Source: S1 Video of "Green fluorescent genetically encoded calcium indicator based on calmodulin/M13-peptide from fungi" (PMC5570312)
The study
The authors build a calcium sensor, FGCaMP, from fungal calmodulin, a fungal calmodulin-binding peptide and circularly permuted EGFP, and test it as purified protein, in cultured cells and in living zebrafish larvae.

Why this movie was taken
It is part of the test in living animals. A zebrafish larva, 4 days post fertilization, nacre background, expresses FGCaMP transiently in a subset of neurons (pan-neuronal elavl3 Gal4 line). It is paralyzed with pancuronium, embedded in agarose and given 1 mM 4-aminopyridine, a drug used to induce neuronal activity; when it was added relative to 0 sec is not stated. Green emission is recorded with 405 and 488 nm excitation. The sensor is designed so that, when calcium rises, emission increases with 488 nm and decreases with 405 nm. One panel; the colours probably code the ratio of the two channels, but no colour key is given. The caption says confocal; a second movie in the paper is light sheet. Printed clock 0 to 300 sec; 210 frames, so about 1.4 s apart if evenly spaced. Scale bar 200 µm.

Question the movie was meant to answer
Does the sensor signal change in neurons of the living larva under the drug, and if so where and when?

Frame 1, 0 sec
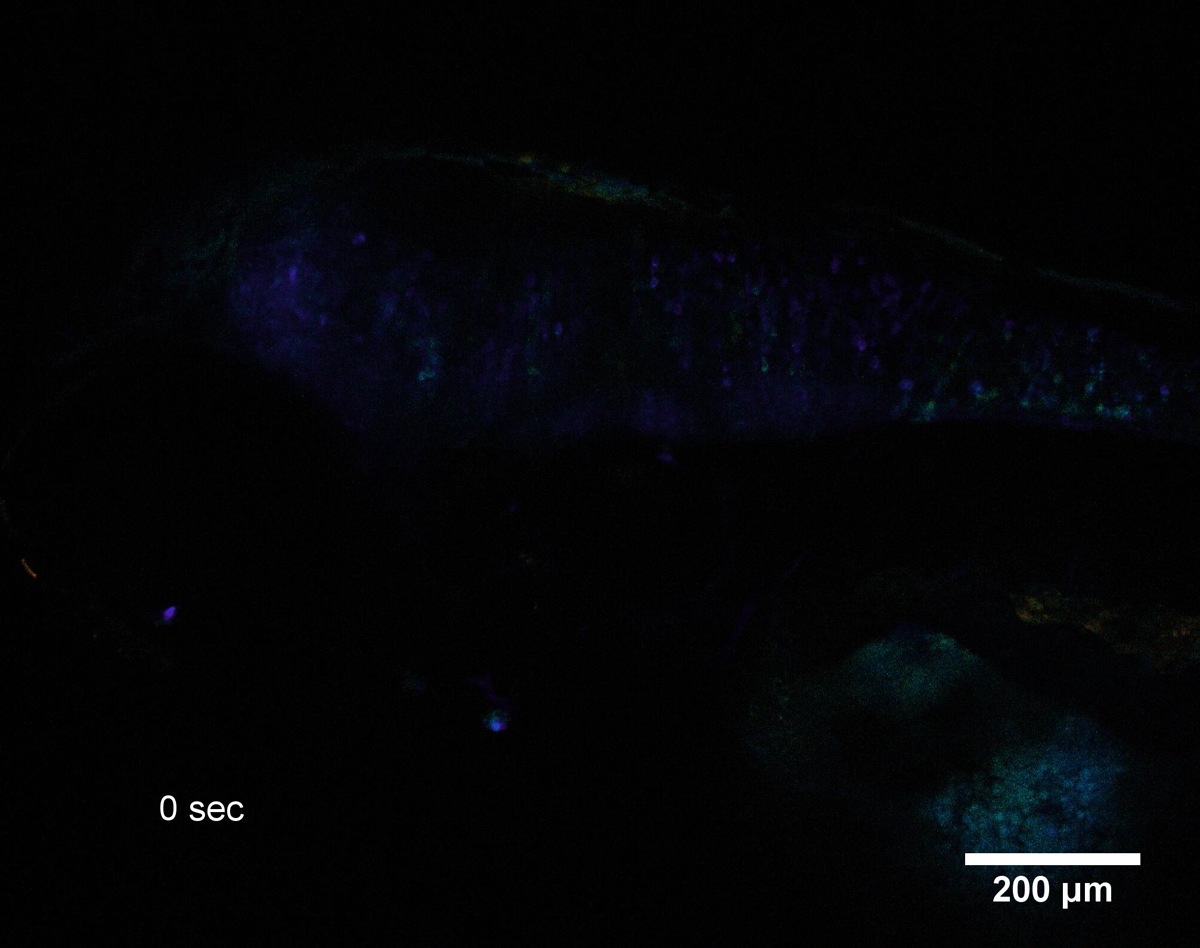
The larva's central nervous system lies along its back, from the brain above the dark, unlabelled eye, through the hindbrain, and narrowing into the rostral spinal cord. Expression is transient and mosaic, so scattered neuronal cell bodies stand out, mostly in the hindbrain and cord, over a fainter haze that is probably neurites and out-of-focus cells.

When a neuron fires, voltage-gated channels admit calcium, which pumps and exchangers then remove. In FGCaMP, calcium-loaded calmodulin grips its peptide and shifts the chromophore toward the form excited at 488 nm, at the expense of the 405 nm form. 4-Aminopyridine blocks voltage-gated potassium channels, which slows repolarization and boosts transmitter release, so coupled circuits may be driven into seizure-like bursts. Pancuronium blocks muscle acetylcholine receptors, so such bursts should not move the body.

At 0 sec the neurons are dim and no region stands out as jointly active, which fits a low-calcium or between-burst state, although one frame cannot define rest. Neighbouring cells already differ in display colour, perhaps through different resting calcium, expression level or autofluorescence. The granular signal in the ventral trunk, around the yolk and gut, is probably autofluorescence, a useful non-neuronal comparison.

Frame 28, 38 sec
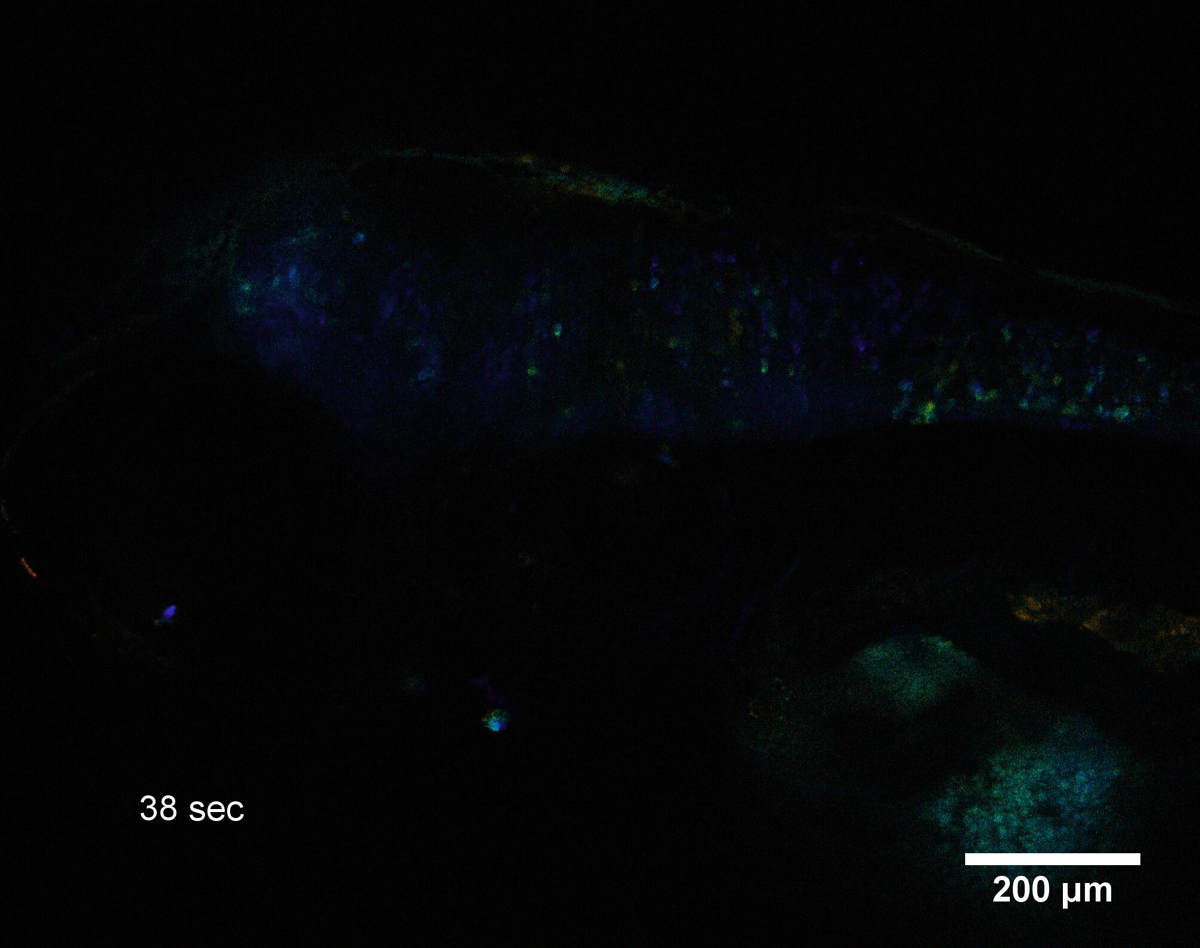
The neurons have not yet joined in a burst that spreads across the brain. The ratio display does shift throughout the brain and cord, but nearly all of that comes within the first 3 to 5 sec. The yolk, gut and skin, which should not report neuronal calcium, shift at least as much. This opening change is therefore probably optical, such as unequal bleaching under the two excitation lines, rather than a calcium rise.

Better evidence for calcium is that neurons then diverge. A ventral cluster near the midbrain-hindbrain border climbs a little further to about 14 sec and falls well back by 38, while a few cells at the front edge of the brain and one in the hindbrain drift upward. Bleaching alone would not readily send cells opposite ways, and the tissue stays in place to within about 2 µm, although a slight change of focus could still alter which cells are seen. Local, unsynchronized firing probably explains it: the cluster may fire briefly and then clear its calcium, perhaps because 4-aminopyridine raises excitability before circuits synchronize.

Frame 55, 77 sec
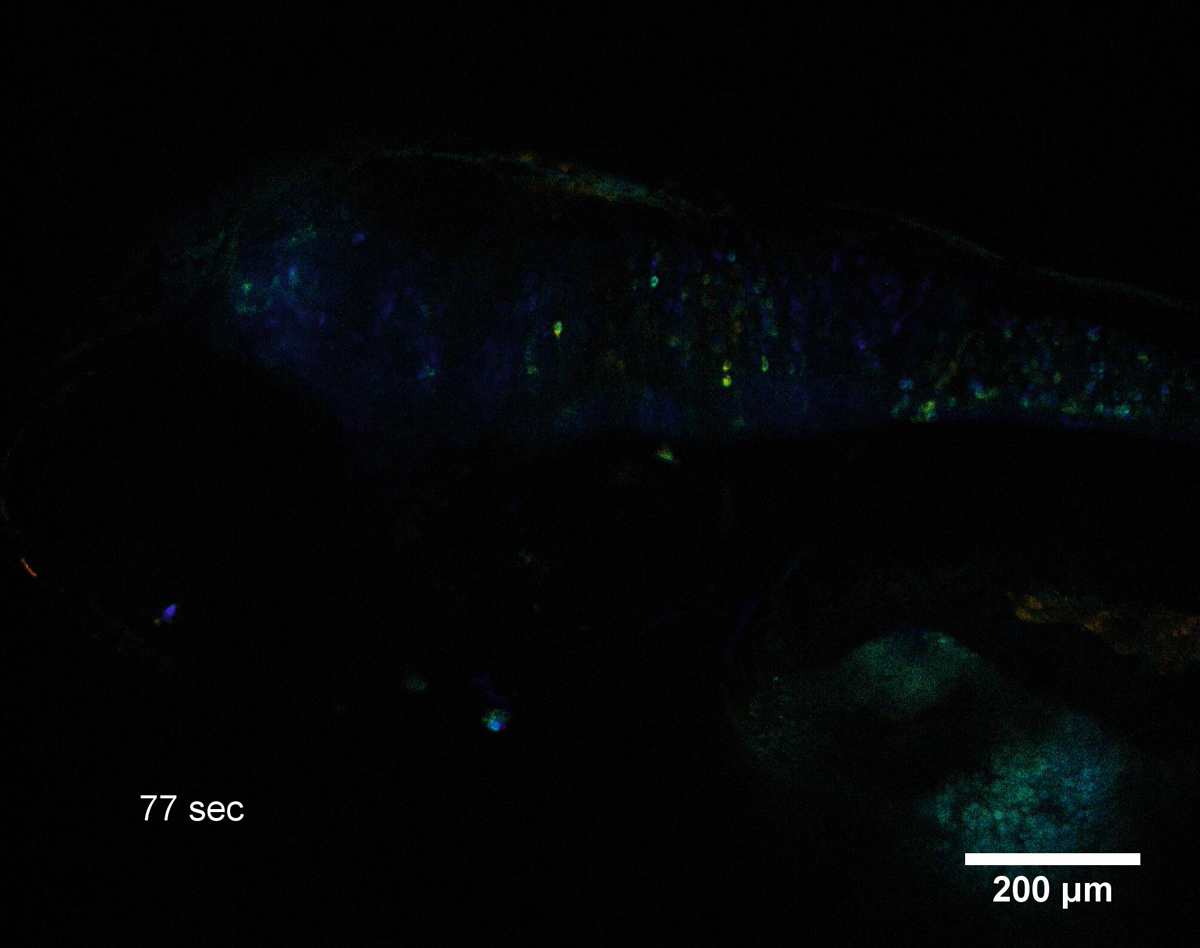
Individual hindbrain neurons are now raising their calcium one after another rather than as a network burst. A ventral pair in the mid-hindbrain stands out by 46 sec, a neuron further forward by about 64 sec, and a dorsal one by about 72 sec. Most neighbours change little, and so does the yolk and gut region, so unlike the early shift this is hard to blame on bleaching. It strengthens the case for local calcium signals.

These neurons stay elevated for many seconds, far longer than a single spike. Probably 4-aminopyridine prolongs each spike and raises synaptic drive, so repeated firing brings in calcium faster than pumps clear it; slow calcium release by the sensor, or failing calcium control in stressed cells, could also contribute. A cell just below the hindbrain, at the upper edge of the ear and possibly in a cranial ganglion, instead brightens by 57 sec, dims, and is bright again at 77 sec, suggesting repeated transients, though small focus shifts remain possible. The haze at the front of the brain and most cord cells show no joint rise.

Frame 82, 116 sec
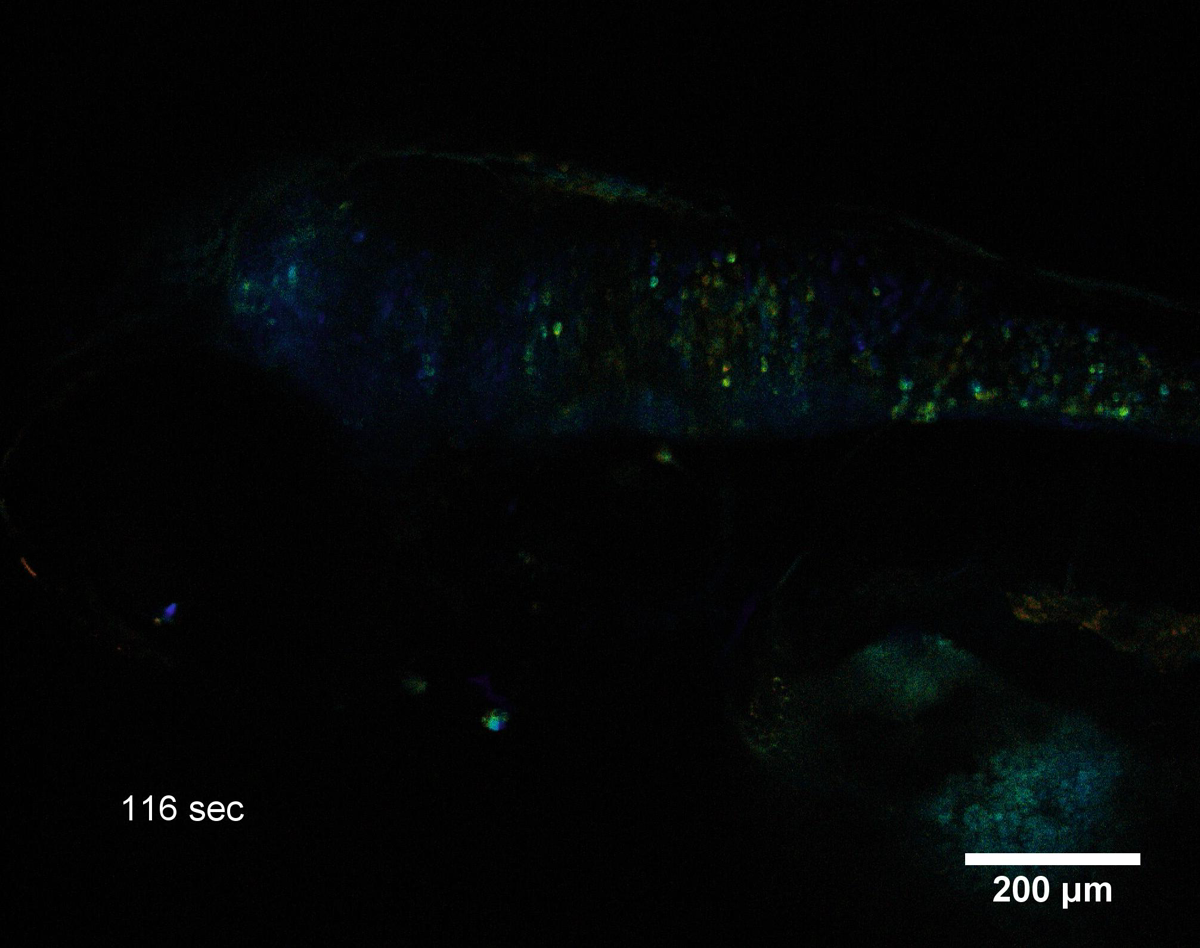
The calcium rise is probably recruiting more neurons, now as a loose regional group in the mid-hindbrain and rostral cord. A dorsal mid-hindbrain neuron becomes prominent by about 103 sec, many neighbours shift their ratio display by 116 sec, and several cord neurons, especially ventral ones, strengthen from about 103 sec. This builds over tens of seconds, with no wavefront, so it is not one synchronous discharge. 4-Aminopyridine probably increases transmitter release, so active cells drive their partners and calcium accumulates, although each cell could also be responding independently.

The forward hindbrain neuron and both cells of the ventral pair stay elevated, whereas the dorsal neuron that rose by 72 sec falls back around 91 and returns by 103, so not every rise is sustained. The cell below the hindbrain dims around 97, returns at 103, dips near 106 and returns by 110, consistent with repeated transients. A fine web at the front of the yolk, probably peripheral neurites, also begins to shift its ratio, while the plain yolk and gut change little. That contrast, with tissue that hardly moves, argues against a global optical drift.

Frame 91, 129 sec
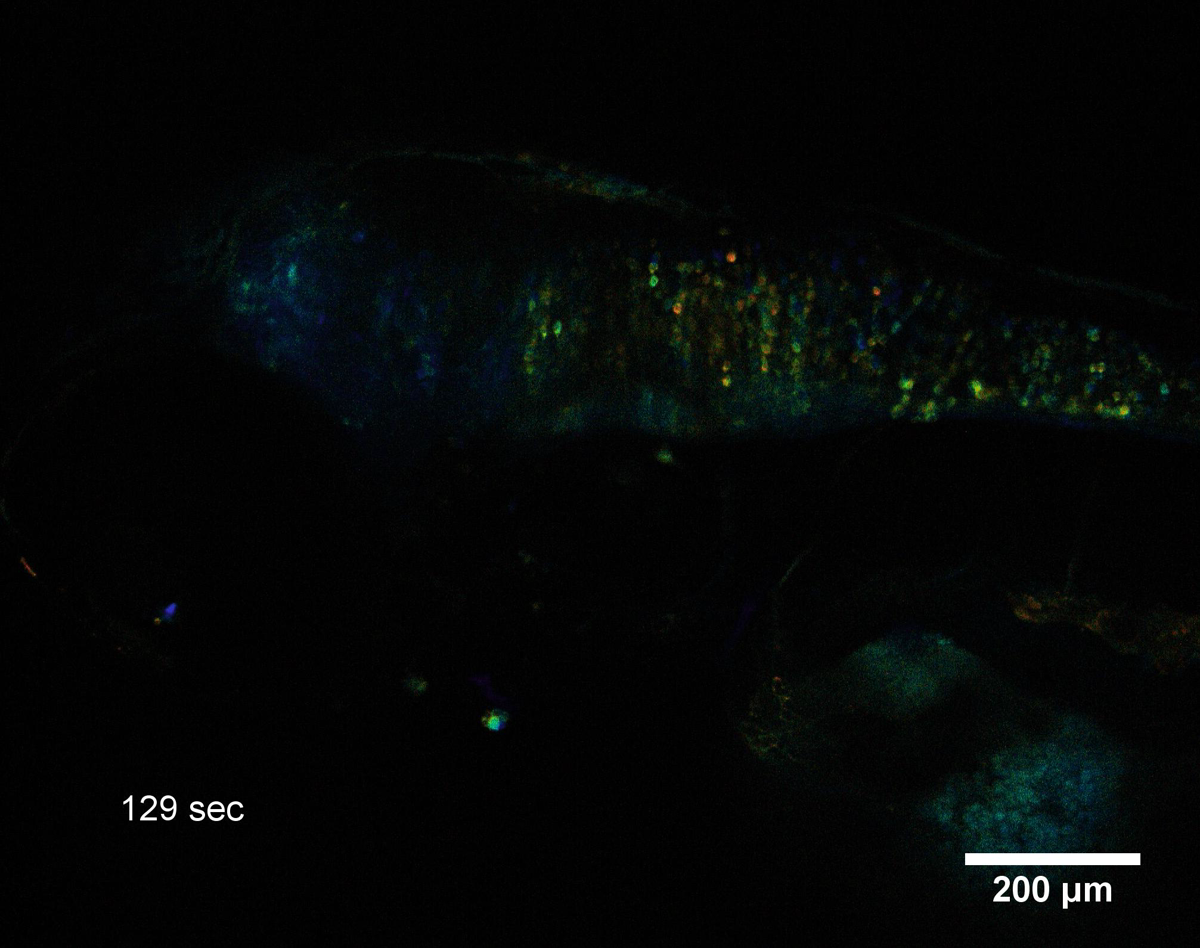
The hindbrain and cord neurons now make their first joint calcium rise, probably the start of a network burst. Until 126 sec recruitment is still cell by cell but accelerating: a dorsal neuron in the caudal hindbrain shifts its ratio display by about 120 to 123 sec, another in the mid-hindbrain emerges by 123, and the mid-hindbrain as a whole is furthest ahead, so the burst may have grown there. Then, between 126 and 129 sec, many hindbrain cells shift together, with a weaker change in the cord. The ventral hindbrain haze, probably neuropil, shifts too, as expected if axons and dendrites are active along with cell bodies.

The steepest change comes within about 3 sec from the mid-hindbrain into the cord, with no clear delay along that length. This suggests that 4-aminopyridine has raised excitability and transmitter release enough for coupled neurons to recruit one another through fast connections. The front of the brain changes far less, and the cell below the hindbrain dims instead. The neurite-like web at the front of the yolk shifts too, whereas the plain yolk and gut do not, and neurons change in place, favouring calcium.

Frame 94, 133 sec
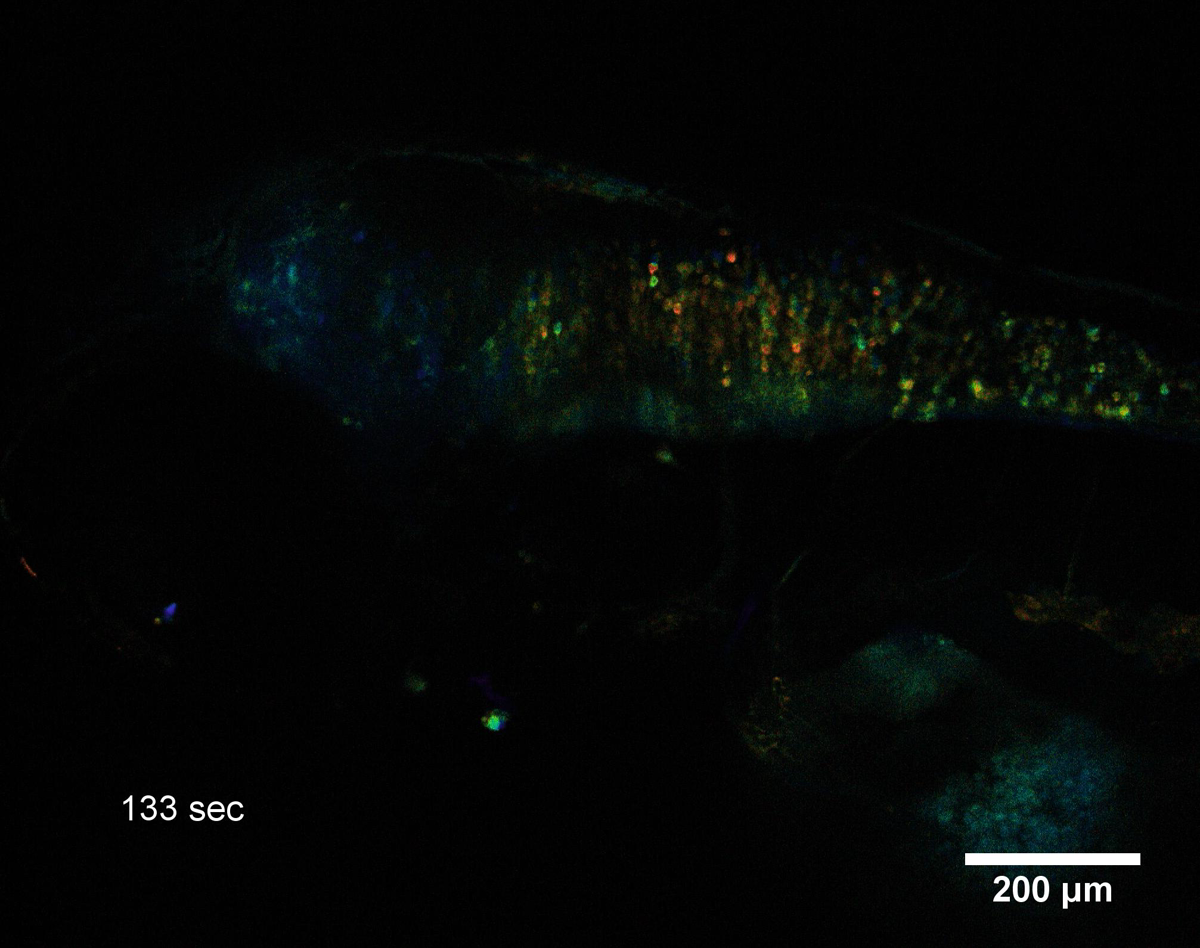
The hindbrain burst is deepening rather than ending: calcium keeps climbing for another 4 s, with no sign yet of recovery. The ventral haze of the caudal hindbrain, probably neuropil, strengthens by 131 sec, and many cell bodies above it shift further by 132 to 133. Thin neurites have a high surface-to-volume ratio and can load calcium quickly, so they may lead the somata, but mixed depths leave that order uncertain. The continued climb probably reflects repeated firing, with 4-aminopyridine prolonging spikes and transmitter release, plus any lag in the sensor.

The burst also reaches peripheral neurons. A faint patch below the ear, joined to a nerve-like strand that curves behind it, shifts its ratio strongly between about 129 and 134; it is probably a cranial ganglion, perhaps vagal, wired to the active hindbrain. Recruitment stays selective in strength: of two adjoining dorsal neurons, the upper shifts strongly while the lower, already elevated, gains much less. The rostral hindbrain is now climbing steeply too, the cord less, and the front of the brain hardly at all. The plain yolk shows no matching shift, so focus drift alone is an unlikely explanation.

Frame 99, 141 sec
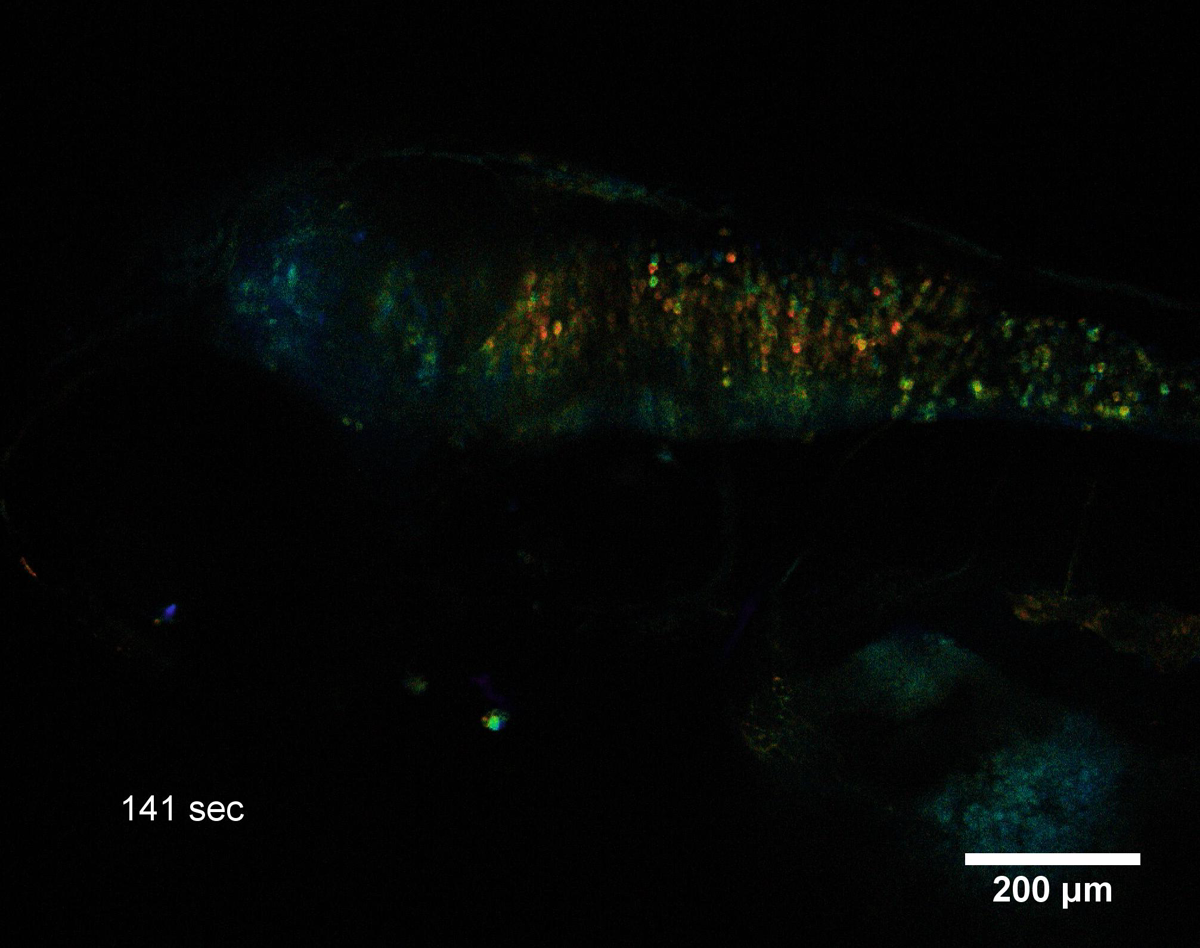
The burst is now spreading forward through the rostral hindbrain, more slowly the further it goes. The rear of this region climbs together with the mid-hindbrain around 131 sec, its middle around 134, and its front edge only from about 138, and by 139 the whole group is strongly shifted. Cells and haze just ahead of it, probably around the midbrain-hindbrain border, begin a smaller rise by 139 to 141, while the front of the brain still changes little.

A lag of several seconds over 100 to 150 µm is far slower than axonal conduction, and contrasts with the nearly simultaneous rise from the mid-hindbrain into the cord. Probably each forward circuit needs seconds of synaptic drive, strengthened by 4-aminopyridine, before inhibition gives way, although sensor lag could blur the timing.

Late recruits also appear caudally, including two nearby neurons that strengthen between about 135 and 141. Meanwhile a mid-hindbrain neuron begins to fall by 138, as if calcium removal is overtaking entry there, and the probable ganglion below the ear fades, as does the cell below the hindbrain. The cord largely holds its level. The yolk stays steady, arguing against a global optical shift.

